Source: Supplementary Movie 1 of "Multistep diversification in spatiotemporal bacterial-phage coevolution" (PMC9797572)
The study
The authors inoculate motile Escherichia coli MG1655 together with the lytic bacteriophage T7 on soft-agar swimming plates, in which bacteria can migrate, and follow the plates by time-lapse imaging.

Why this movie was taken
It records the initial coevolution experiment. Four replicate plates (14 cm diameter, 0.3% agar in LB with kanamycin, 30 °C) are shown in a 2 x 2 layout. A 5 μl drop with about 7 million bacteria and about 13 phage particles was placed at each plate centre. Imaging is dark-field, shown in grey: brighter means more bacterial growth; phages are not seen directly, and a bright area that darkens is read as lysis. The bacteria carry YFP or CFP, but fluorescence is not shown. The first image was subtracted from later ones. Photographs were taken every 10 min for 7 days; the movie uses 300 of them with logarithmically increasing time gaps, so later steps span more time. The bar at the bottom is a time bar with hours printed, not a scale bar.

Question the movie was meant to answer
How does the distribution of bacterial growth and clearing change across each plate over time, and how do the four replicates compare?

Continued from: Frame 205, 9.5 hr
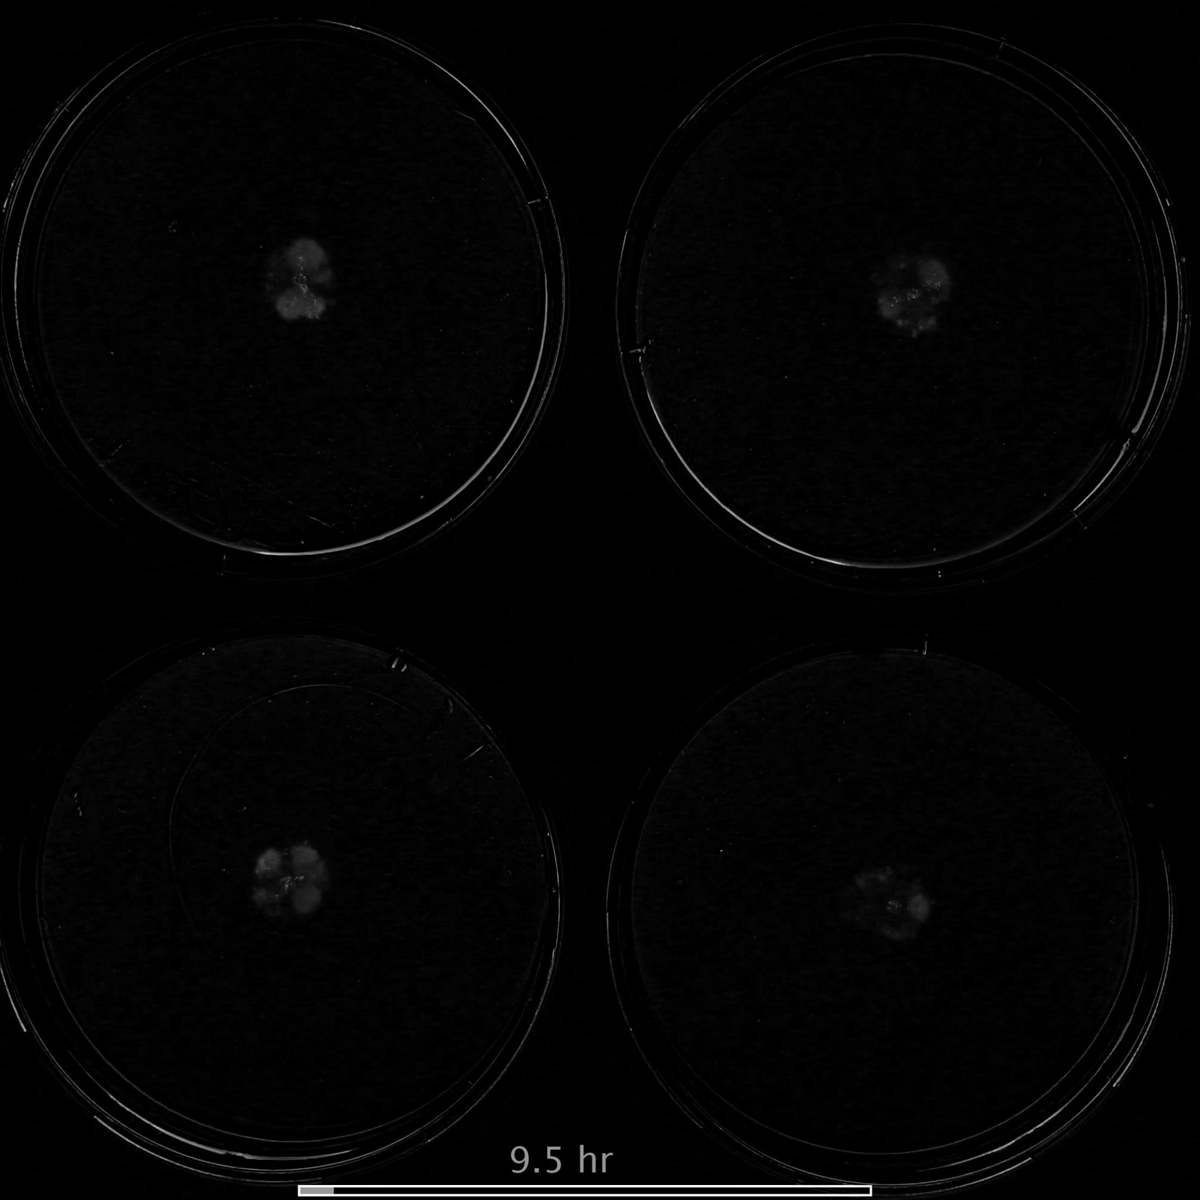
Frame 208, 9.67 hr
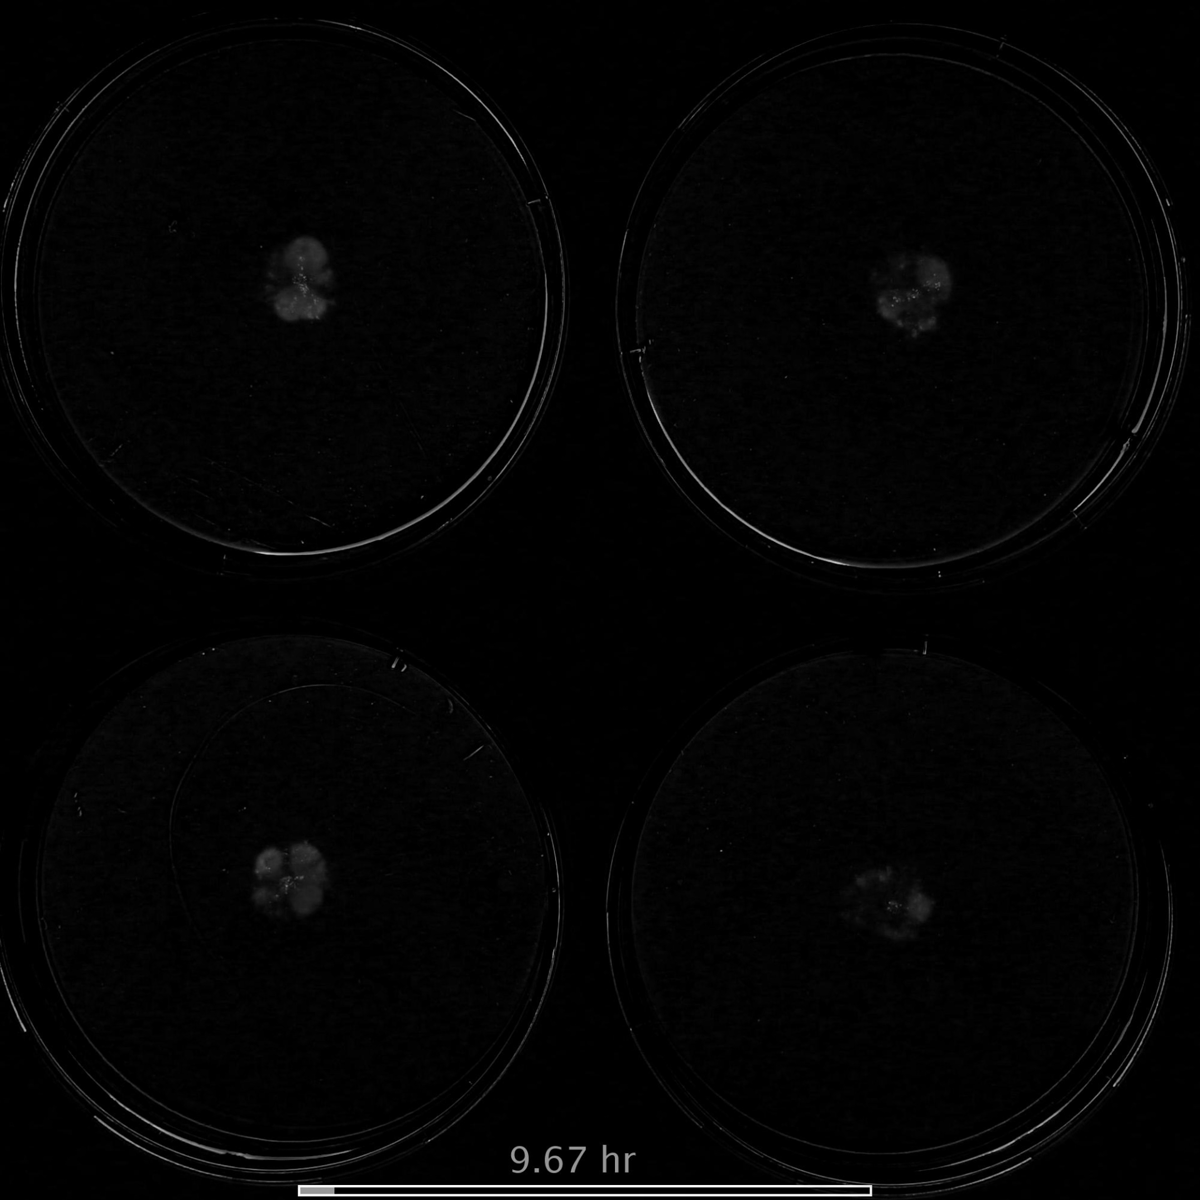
The regrowing bacteria are multiplying quickly on ground that T7 had cleared. In only ten minutes the light scattered by the regrowth rises by about 20-25% in every plate. If scatter follows cell number, that is roughly one doubling per half hour, close to healthy growth at 30 °C even on partly used medium. The same clusters persist and fill out, most clearly the two opposite lobes in the upper-left plate, and outer edges advance by up to about half a millimetre. Swimming could produce that advance, but brightening alone would also carry faint margins over the detection limit.

No cluster is clearing. The first population hollowed out within about an hour once lysis became visible, whereas this growth has persisted for about 2 hours since patches emerged, on ground that should be rich in T7. That strengthens the case for resistance, although slow phage production or patchy contact could also delay lysis. Darker gaps still separate the clusters, consistent with separate founders whose descendants have not yet mixed. The lower-right plate remains the sparsest, and the interval is too short to judge motility.

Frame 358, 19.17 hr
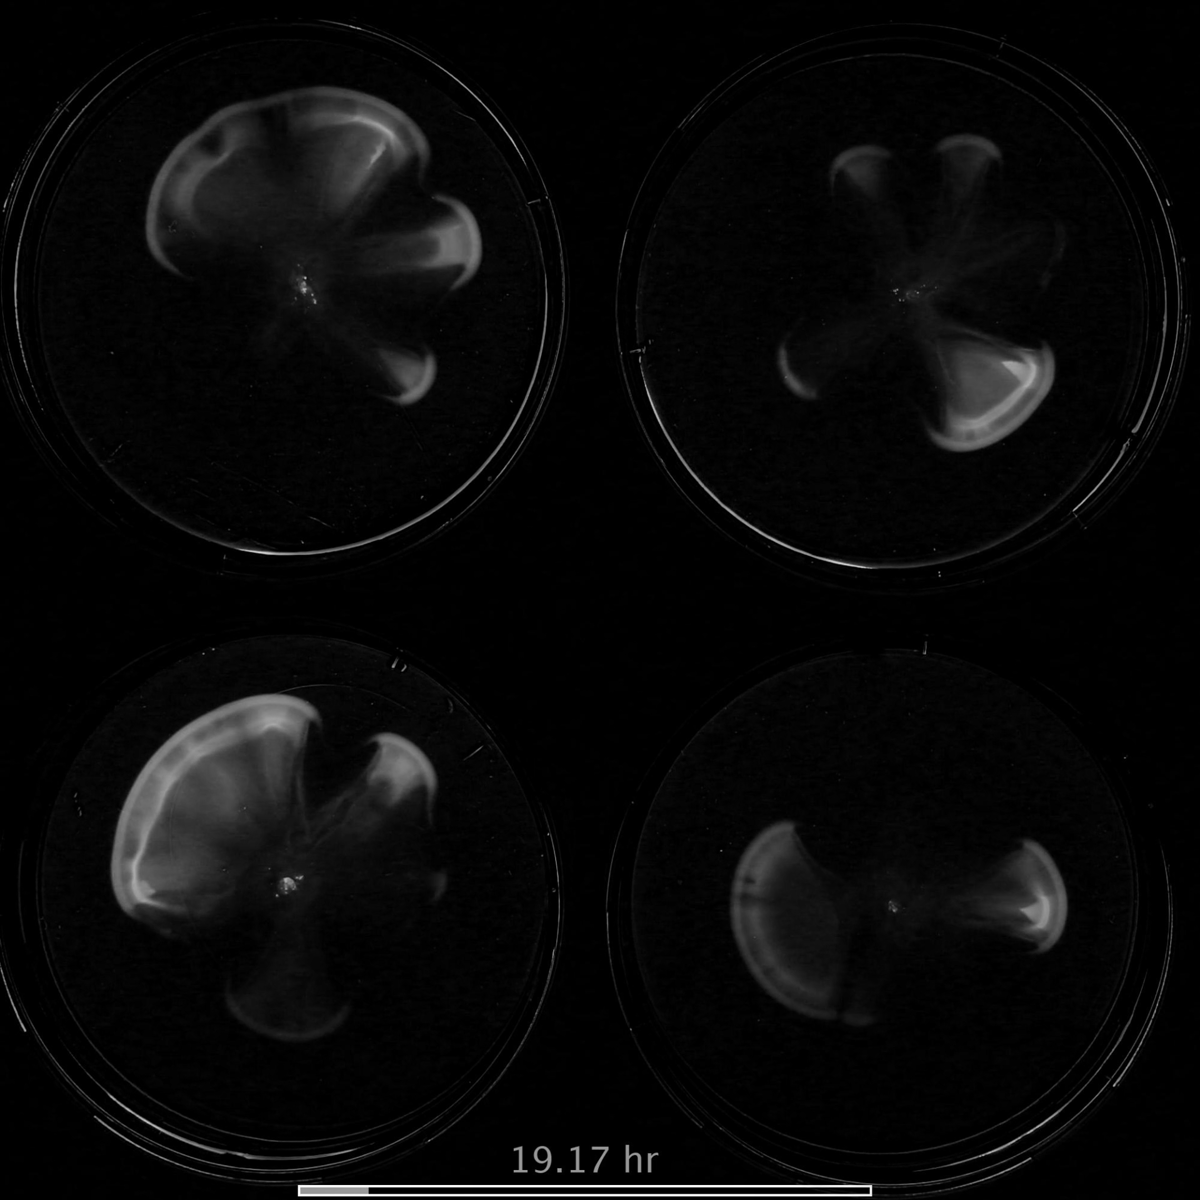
The regrown bacteria are migrating again and T7 is overtaking parts of the front, breaking each population into sectors. The clusters first fused into nearly continuous swarms with bright rims by 11-12.5 hr; dark wedges then opened and widened outward. In the upper-left plate the front reaches about 50 mm from the centre, averaging roughly 4 mm per hour, so my suspicion of impaired motility was wrong.

Clearing of this regrowth also weakens my resistance reading: many cells were probably still susceptible or only partly resistant, or the phage adapted to them. Starvation is a poor explanation, because phage-free plates of the same study stay densely filled behind the front, and it should not erase front arcs facing fresh agar, as on the right side of both the upper-right and lower-left plates. Phage probably travels with the swarm, so local lysis at the front leaves an empty wedge behind it, as in other work where sector-shaped clearing marked phage co-propagating with swimming hosts (PMC7108739).

Persisting fans may descend from better-protected lineages or have escaped infection. They number two in the lower-right plate but several elsewhere, suggesting chance founders.

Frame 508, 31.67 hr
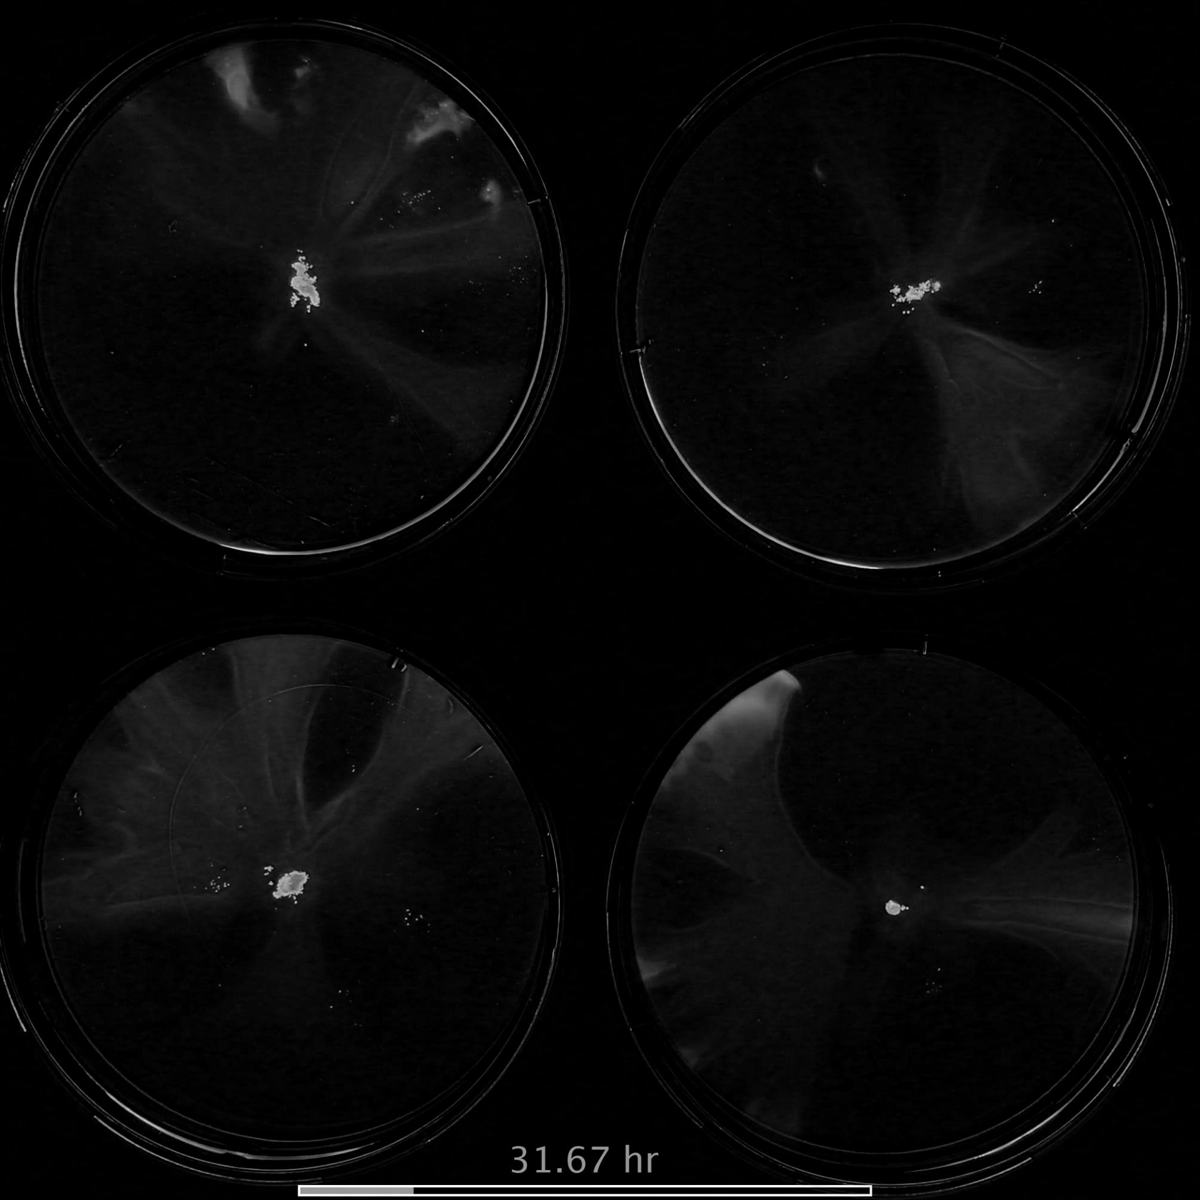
T7 has won a second, far wider round: the swarms reached the plate walls and most were then lysed. In the lower-left plate, notches cut the broad front into lobes by 23 hr. The lobes reached the wall by about 25 hr, still advancing 3-4 mm per hour, and were mostly cleared by 29.5 hr. Starved cells should still scatter light, so this loss favours lysis. The persisting fans I thought might be better protected were thus mostly just ahead of the phage. Faint radial streaks are probably debris or sparse survivors.

The lower-right plate lags, with one dense outer sector still standing. In the upper-left plate, patches that regrew in cleared ground became ringed and fragmented, suggesting renewed phage attack.

Meanwhile, compact clumps at every inoculation site, only specks at 19.17 hr, have grown without spreading or clearing. Together with small scattered colonies elsewhere, these are better candidates for resistance, perhaps bought with lost motility, as some lipopolysaccharide mutants show.

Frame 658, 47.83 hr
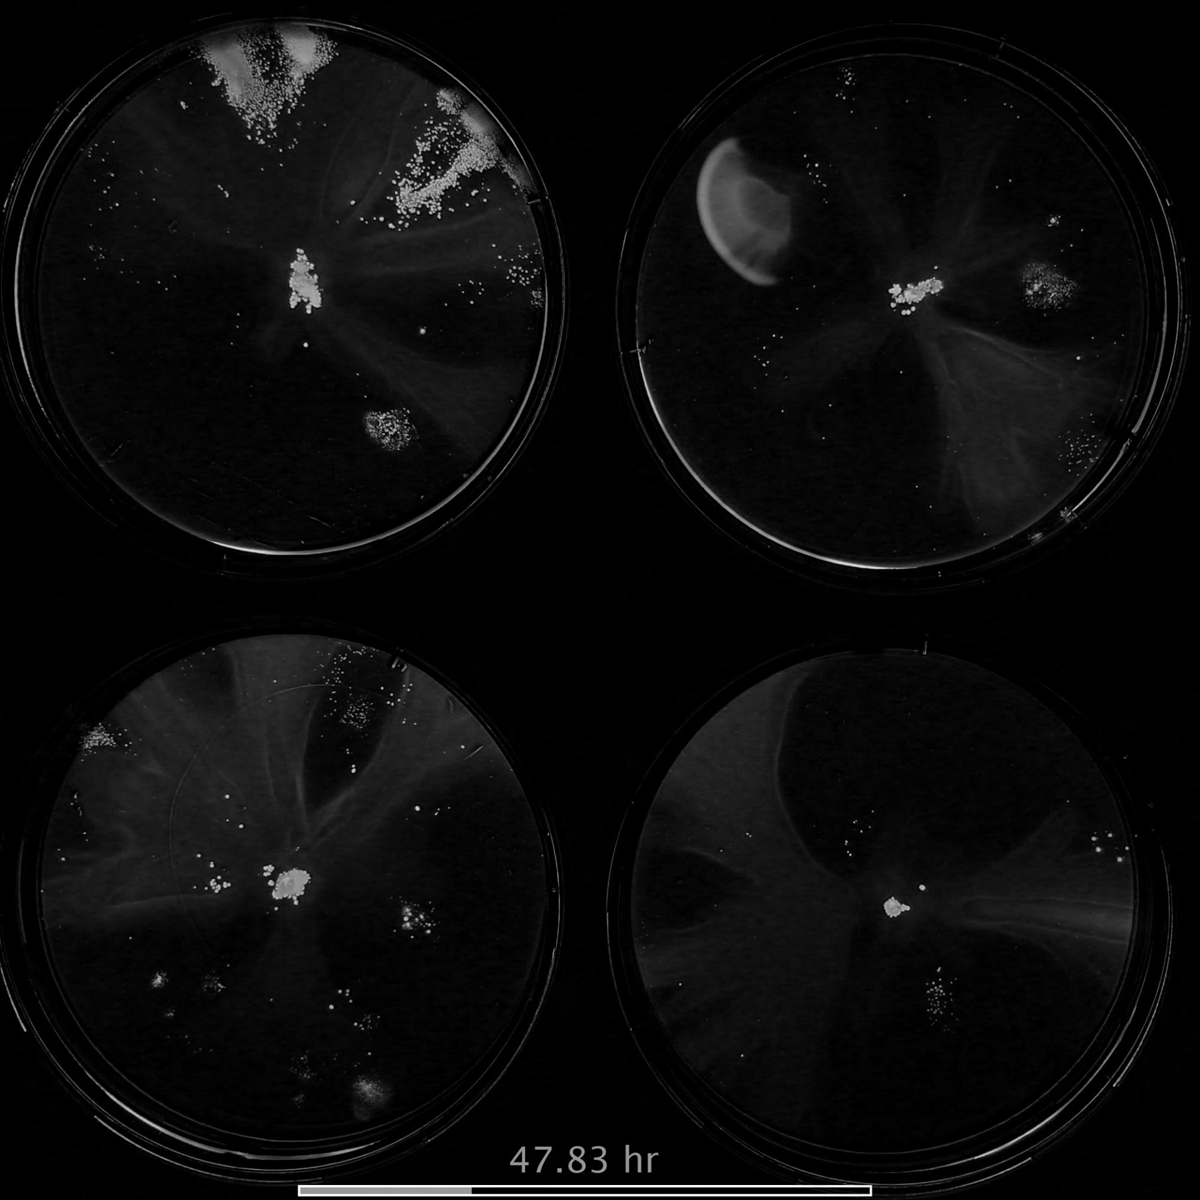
The bacteria left behind by T7 are now persisting mainly as compact colonies rather than as swimming swarms. Lysis finishes first: the lower-right plate's last dense sector is mostly gone by 36.5 hr, and the upper-left plate's rim patches fade too. From about 34-36 hr, hundreds of tiny colonies appear in and around those upper-left patches. Each stays compact and grows for many hours without clearing, strengthening the case for resistance with impaired motility. Other work links truncated lipopolysaccharide to T7 resistance (PMC6609704) and to loss of flagella (PMC11394844). Each grain could be an independent mutant, or kin scattered by an earlier swimming ancestor. Round clusters of grains in the upper-left and upper-right plates also widen, from about 5 to 11-12 mm at only 0.3-0.5 mm per hour, so some of their cells probably still move.

One lineage behaves differently. In the upper-right plate, a small patch seeds a swarm that advances at roughly 3 mm per hour toward the wall, into ground showing little lysis residue and probably still holding nutrients. Its crescent shape and ragged, missing inner side suggest phage is lysing it from behind, though depleted agar could also limit inward growth.

The lower-right plate has the fewest colonies.

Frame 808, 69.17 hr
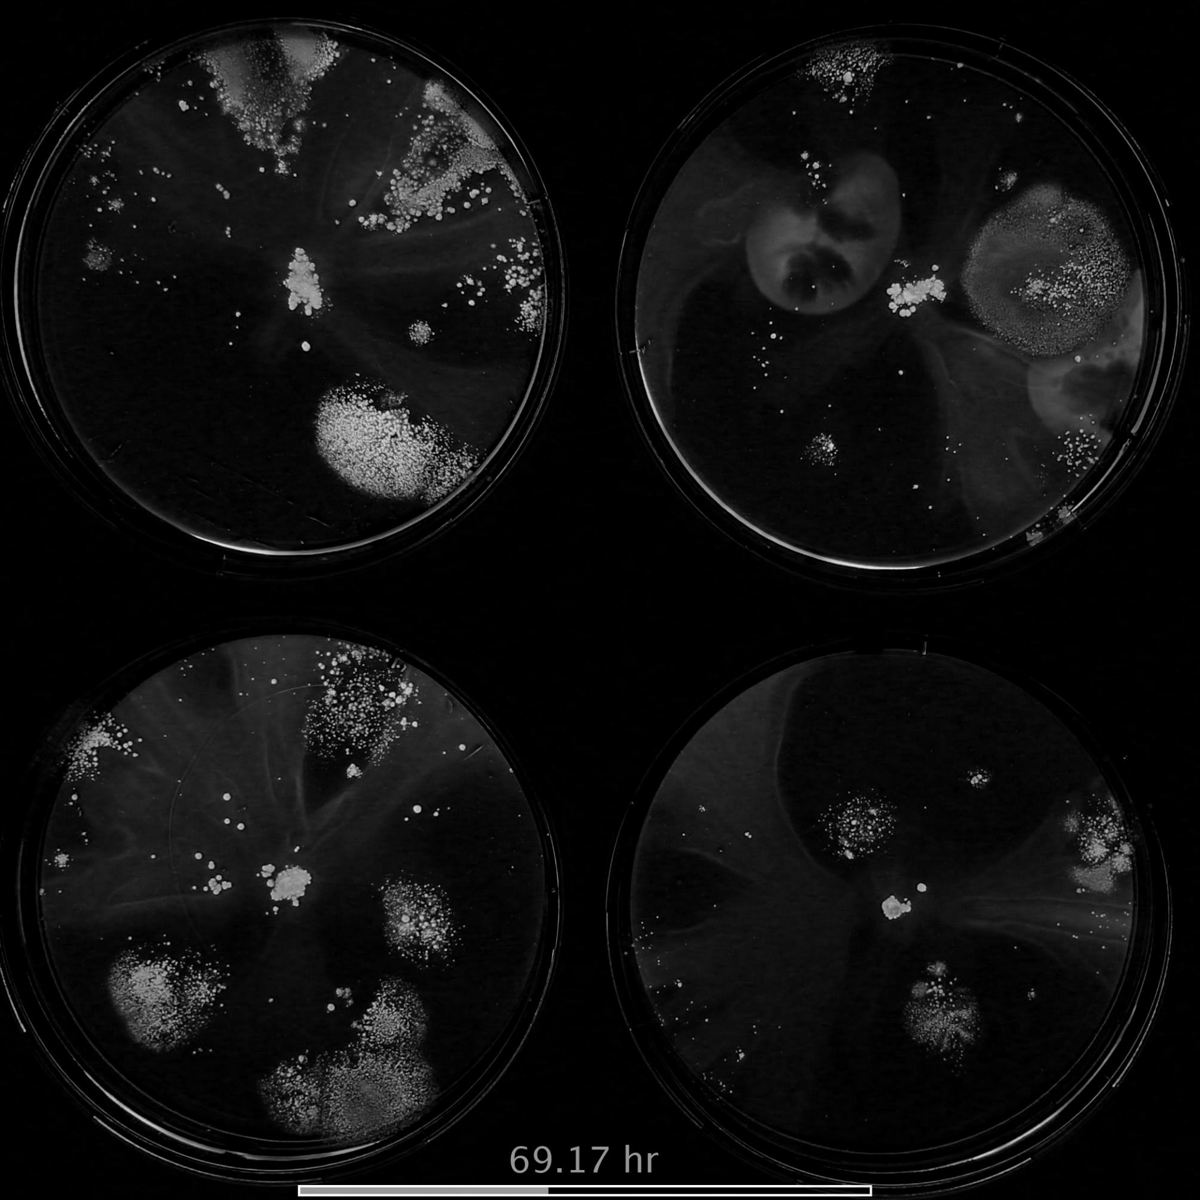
The bacteria are now spreading in two ways, one fast and doomed, the other slow and durable. In the upper-right plate, the crescent swarm reached the wall by about 50-52 hr. Its surviving front then ran along the wall at roughly 3.3 mm per hour while narrowing, and was gone by 65 hr. Undiminished speed in a shrinking front suggests T7 closing in from the flank rather than starvation. Two more swarms arose there from about 61-63 hr; the one near the centre already contains dark holes and the one at the wall is ragged inside, probably lysis from within.

In all four plates, granular patches expand without clearing, the largest at about 0.6-0.7 mm per hour, while the central clumps widen by only about 1-2 mm in 21 hr. Slowly motile cells probably carry resistance outward, some settling as non-motile colonies. Alternatively, susceptible swimmers are lysed as they spread, leaving resistant mutants. The lower-right plate still has the least growth.

